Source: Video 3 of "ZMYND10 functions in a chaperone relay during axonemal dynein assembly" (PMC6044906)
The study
The authors use CRISPR to make mice with mutations in Zmynd10, a gene linked to the human motile-cilia disease primary ciliary dyskinesia. They examine cilia and axonemal dynein motors in several tissues, including brain, airway, oviduct and testis.

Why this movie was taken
It is part of the description of ependymal cilia in animals with different Zmynd10 alleles. It shows live tissue from a postnatal day 24 mouse carrying the p.M179del allele, which the paper classes as a mild hypomorph; the next video shows a null allele (p.L188del, day 29). The sample is a coronal vibratome brain section (400 µm thick in the methods), in culture medium, filmed by high-speed video microscopy at the surface of the ventricle. Single greyscale panel, with no fluorescent marker described. Scale bar 20 µm. Frame rate and real duration are not stated, and no clock is printed. About half of the 600 frames are distinct.

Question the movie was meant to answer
Do the cilia on the ventricle surface move, and if so in what pattern, and is there any movement of particles in the fluid nearby?

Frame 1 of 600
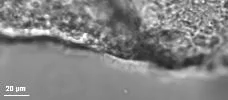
The ependyma, a single layer of multiciliated cells, lines the ventricle here and separates the brain tissue, whose granular texture fills the upper part of the section, from the medium that replaces cerebrospinal fluid below it. In healthy brain, each mature ependymal cell carries a tuft of motile 9+2 cilia. Dynein arms along the axoneme hydrolyse ATP to slide neighbouring microtubule doublets, and structural links turn that sliding into bending. Aligned, coordinated tufts then drive fluid along the wall.

The motors are built in the cytoplasm before entering the cilium, and other work places ZMYND10 among the factors this assembly needs. The p.M179del protein probably retains some function, so the test is whether enough working dynein reaches these cilia to power a beat and move fluid.

At this instant the ependymal border looks continuous, and a hazy, faintly streaked fringe projects several micrometres into the lumen midway along the wall, probably cilia seen edge-on. Individual axonemes are not resolved, since contrast comes only from refractive differences and the image is soft. One small particle lies free in the lumen, tens of micrometres from the wall, and could report flow. A single frame cannot show whether the cilia are beating or still.

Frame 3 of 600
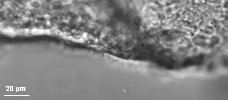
The fluid near the ependyma is already moving. The free particle shifts by a little over 1 µm in two small steps in the same direction, roughly parallel to the wall, while the tissue beneath the ependyma stays in place, so the stage or slice did not drift. Flow driven by beating cilia would carry a particle this way, but slow drift of the medium would too. Diffusion usually reverses direction often, and two steps are too few to exclude it.

In the fringe midway along the wall, the fine dark streaks seen at first have faded and rearranged, while the cell border behind them holds its position. Cilia changing angle between frames would do this, which would mean some dynein is at work in these M179del axonemes. The change is close to the limit of this soft, compressed image, so a beat still needs a repeating back-and-forth cycle to confirm it.

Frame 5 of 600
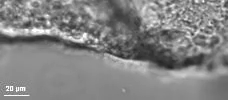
The ependymal cells have changing cilia along more of the wall than the midway fringe. On the neighbouring slope, where the cell border is dark and sharp, a pale band lies within a few micrometres of the surface from the start of the movie. Here the dark line along its luminal edge has faded and finer pale streaks have formed, while the border and the tissue behind it stay in place. The slope fringe changes about twice as much between distinct images as the tissue does, so image noise or vibration alone is unlikely to be the cause. Cilia swinging to a new angle would alter refraction this way, and M179del axonemes with some working dynein could do it. No full cycle has been seen, so neither a beat nor coordination between tufts is shown. The last frame repeats the one before it, so its stillness is not a pause in the cilia.

The free particle advances about 0.5 µm in the single new image, still along the wall in the same direction. That slightly favours steady transport over diffusion, but slow drift of the medium remains just as possible.

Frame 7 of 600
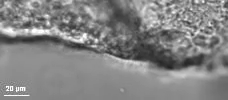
The fringe along the dark-bordered slope has changed again, and this time partly in reverse. The pale band and its fine streaks just off the surface thin and become fainter, while the cell border and the tissue behind it stay fixed. Loss of this refraction within a few micrometres of a stationary surface fits cilia swinging out of the angle that made them visible, so a return movement is plausible in these M179del axonemes. That would require dynein to bend the axoneme alternately in opposite directions, probably using motors assembled with the partly working ZMYND10. One strengthening and weakening, amounting to only a few per cent in brightness, does not establish a rhythm.

The free particle keeps going the same way along the wall, by about 1.4 µm in two similar steps. Persistent direction makes diffusion alone less likely, but cilia-driven flow still cannot be separated from bulk drift of the medium.

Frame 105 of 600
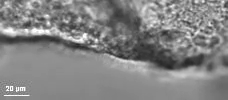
The fluid beside the ependyma moves faster close to the flatter, ciliated stretch, which points to the cilia as its driver. The free particle is carried about 75 µm along the wall and obliquely toward it. Its pace rises from about 0.6 µm per frame at 23 µm from the surface to about 1.4 µm per frame at 10 µm, and just before frame 100 it enters the fringe of the flatter stretch and is lost from view. A medium sliding as a whole would not speed one particle up like this, although currents shaped by the chamber could.

The cilia are very probably beating. Fine streaks on the slope and midway tuft sharpen, fade and re-form within a few images beside an unmoved border. On the lower slope the change recurs roughly every 15-17 distinct images, a rhythm that passive swaying would not easily give. M179del ZMYND10 therefore appears to support assembly of enough dynein for repeated bending. Stroke shape is unresolved, and beat frequency cannot be given without a frame rate.

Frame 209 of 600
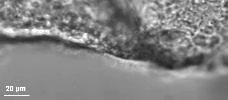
The ependymal cilia keep up the same motion with no sign of running down. The fringe still reaches roughly 5-8 µm into the lumen along the slope and midway tuft, and it changes by the same amount as before. The flatter stretch joins in: the shadow within about 5 µm of its border deepens and softens about every six distinct images, so cilia there are very probably beating too. Persistence over many cycles suggests that the cells still supply ATP to the axonemes and that M179del ZMYND10 allows enough dynein assembly for sustained bending.

The tufts do not share one rhythm. Brightness of the tissue beside the lower slope swings about every 16 distinct images, probably because cilia above or below the focal plane overlie it, while the flatter stretch runs more than twice as fast. Neighbouring cells with separately timed tufts would give this, but whether it is abnormal cannot be inferred. Without a clear moving tracer in the lumen here, the motion cannot yet be linked to fluid transport in this interval.

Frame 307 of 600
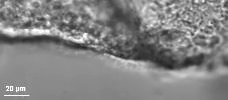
The ependymal cilia still appear to be beating, and a tracer shows that the fluid beside them is moving too. A small dark particle, nearly 40 µm from the wall, travels roughly 4 µm over six frames toward the flatter dark-bordered stretch, running along the wall and obliquely closing on it. This matches the first particle's pace at its start, and the steady heading makes diffusion alone unlikely. A blurred particle farther upstream, off the far end of the midway tuft, creeps the same way at only about 0.14 µm per frame, less than a quarter of that pace. The medium is therefore not sliding uniformly, which favours local pumping, although the two may lie at different depths.

The fringe on the slope and midway tuft keeps its position and reach while its streaks re-form, so the cilia show no obvious decline. Next to the flatter ependyma, the shadow within about 5 µm of the fixed border keeps changing shape in its own quicker rhythm, as a moving tuft would. Together these suggest that M179del ZMYND10 still supports enough dynein assembly for bending, though stroke shape remains unresolved.

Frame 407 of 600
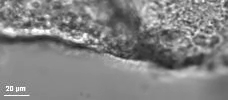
Fluid along the ependyma has been carrying material right past the tufts, and quickly. Between the last note and this one a large blurred body crosses the midway tuft and slope and then the flatter stretch, toward which every tracer heads. It moves at about 0.9 µm per frame over the tuft and lower slope and about 1.5 µm per frame beyond, while the small dark tracer seen earlier also speeds up as it closes on the flatter wall, from about 0.6 to 0.9 µm per frame. Now two dark particles about 5 µm apart, some 35 µm from the wall, travel roughly 3 µm over six frames along the wall and obliquely toward it, keeping their spacing. A blurred particle off the midway tuft goes the same way but covers under 1 µm. Faster transport beside ciliated wall than far from it points to pumping by cilia, with depth differences a likely reason for the slow particle.

The M179del cilia on the slope and midway tuft still re-form their streaks over an unchanged cell border, and the shadow beside the flatter ependyma still deepens and softens. Beating shows no decline, consistent with working axonemal dynein.

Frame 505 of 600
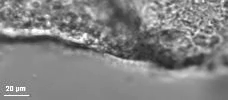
Fluid beside the ependyma speeds particles up as they approach the ciliated flatter stretch, which strengthens the case for local pumping. The two dark particles seen last time both roughly double their pace on the way in, from about 0.5 to 1.0 µm per frame between some 37 and 10-12 µm from the wall. A small refractile particle about 30 µm off the same stretch now covers roughly 7 µm in six frames on the same heading, and it too has been accelerating. A blurred particle off the midway tuft advances less than 1 µm in that time, but steadily. A uniformly sliding medium would do none of this. Particles at the same distance from the wall still differ in pace, probably because they lie at different depths, so an uneven current in the dish contributing to the flow is not excluded.

The M179del ependymal cilia show no visible run-down. Pale streaks on the slope and midway tuft still fade and re-form beside a fixed cell border, at about the same reach. Dynein-driven bending therefore probably continues, with stroke shape unresolved.

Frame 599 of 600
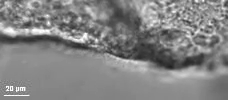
The M179del ependymal cilia are very probably still beating at the end of the recording. Pale streaks on the slope and midway tuft keep shifting within a few micrometres of a fixed cell border, with no loss of reach or vigour. Beside the flatter ependyma the shadow still spreads and deepens in the quick, repeating way it has shown before, which fits a beating tuft and not a single passing particle.

Fluid transport continues. The refractile tracer left along the flatter stretch soon after the last note, still accelerating, to about 1.7 µm per frame. The blurred dark particle off the midway tuft is still creeping the same way at about 0.16 µm per frame, about 1 µm in these frames, and its final stop is only repeated images. It moves slowly although its image lies close to a tuft, probably because it is well out of the focal plane.

Across the movie, sustained rhythmic ciliary motion and one-way, wall-accelerated particle movement fit a partly working ZMYND10 that lets enough dynein be assembled. Whether beat frequency, stroke or coordination is normal cannot be judged without resolved cilia, a time base and a matched wild-type control.

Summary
Ependymal cells carry tufts of motile cilia, and axonemal dyneins turn ATP hydrolysis into bending that can move fluid along the ventricle wall. Other work places ZMYND10 in the cytoplasmic assembly of these motors: mice without it lack both dynein arms and their ventricular cilia do not beat (PMC5895051). Movement here therefore tests how much function p.M179del leaves.

Throughout, streaks and shadows within roughly 5-8 µm of the wall change beside a cell border that stays in place. The changes are rhythmic: about every 15-17 distinct images on the lower slope, and about every six on the flatter stretch, which also shows a component at twice that rate. The midway tuft flickers without one clear rhythm. The amount of change does not fall from start to end. The cilia were therefore very probably beating all along.

Particles moved along the wall and obliquely toward the flatter stretch. Each sharp tracer sped up on the way in: the first went from about 0.6 to 1.4 µm per frame between 23 and 10 µm from the wall, and two around frames 400-500 roughly doubled their pace. A large blurred body crossed the tufts around frames 320-400 at 0.9 to 1.5 µm per frame. One blurred particle off the midway tuft crept at only 0.12-0.17 µm per frame from about frame 240 to the end.

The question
Do the cilia move? Very probably yes. Two immotile Zmynd10 mutant sections from the same study show no rhythmic patches under the same measurement, whereas the wild-type section does.

In what pattern? Partly answered. Stretches of wall run at different rhythms, and on the slope and flatter stretch the brightness pattern repeatedly steps along the wall. Individual cilia, stroke shape and true frequency are unresolved, since there is no frame rate. The kymograph crosses a blurred edge away from these tufts, so its lack of rhythm says little about them.

Do particles move? Clearly yes. That cilia drive them is probable, because tracers accelerate toward the ciliated wall. Drift alone proves nothing: in one immotile section a large particle also drifts, but at a constant pace. Currents in the dish may add to the flow. The wild-type movie is from a younger mouse and has no stated frame rate, so whether the beat is normal cannot be judged.

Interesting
1. All tracers kept nearly the same heading, from frame 1 to about frame 524, and accelerated toward one stretch. M179del cells may retain aligned cilia; in cultured mouse ependyma, alignment responds to flow-like shear stress (PMC7790191). Confidence is moderate for cilia-driven flow and low for normal polarity. Basal-foot orientation could be mapped, and beads tracked before and after blocking ciliary motion.

2. On the flatter stretch and slope, the brightness pattern close to the border shifts from the flatter stretch toward the midway tuft, opposite to particle travel, in each quarter of the movie. This could be a metachronal wave running against the flow, or cilia sweeping back near the surface in their recovery stroke; too slow a sampling rate could also reverse the apparent direction. Confidence is low to moderate. High-magnification imaging at a known, fast frame rate would decide.

3. The lower slope and flatter stretch beat at rhythms differing more than twofold. Other work on mouse lateral ventricle finds ependymal cilia of several frequency classes (PMC5651853), so this may be normal; uneven dynein content between M179del cells is the alternative. Confidence is low. Frequency mapping in wild-type littermates, then dynein-arm staining of the same cells, would separate these.

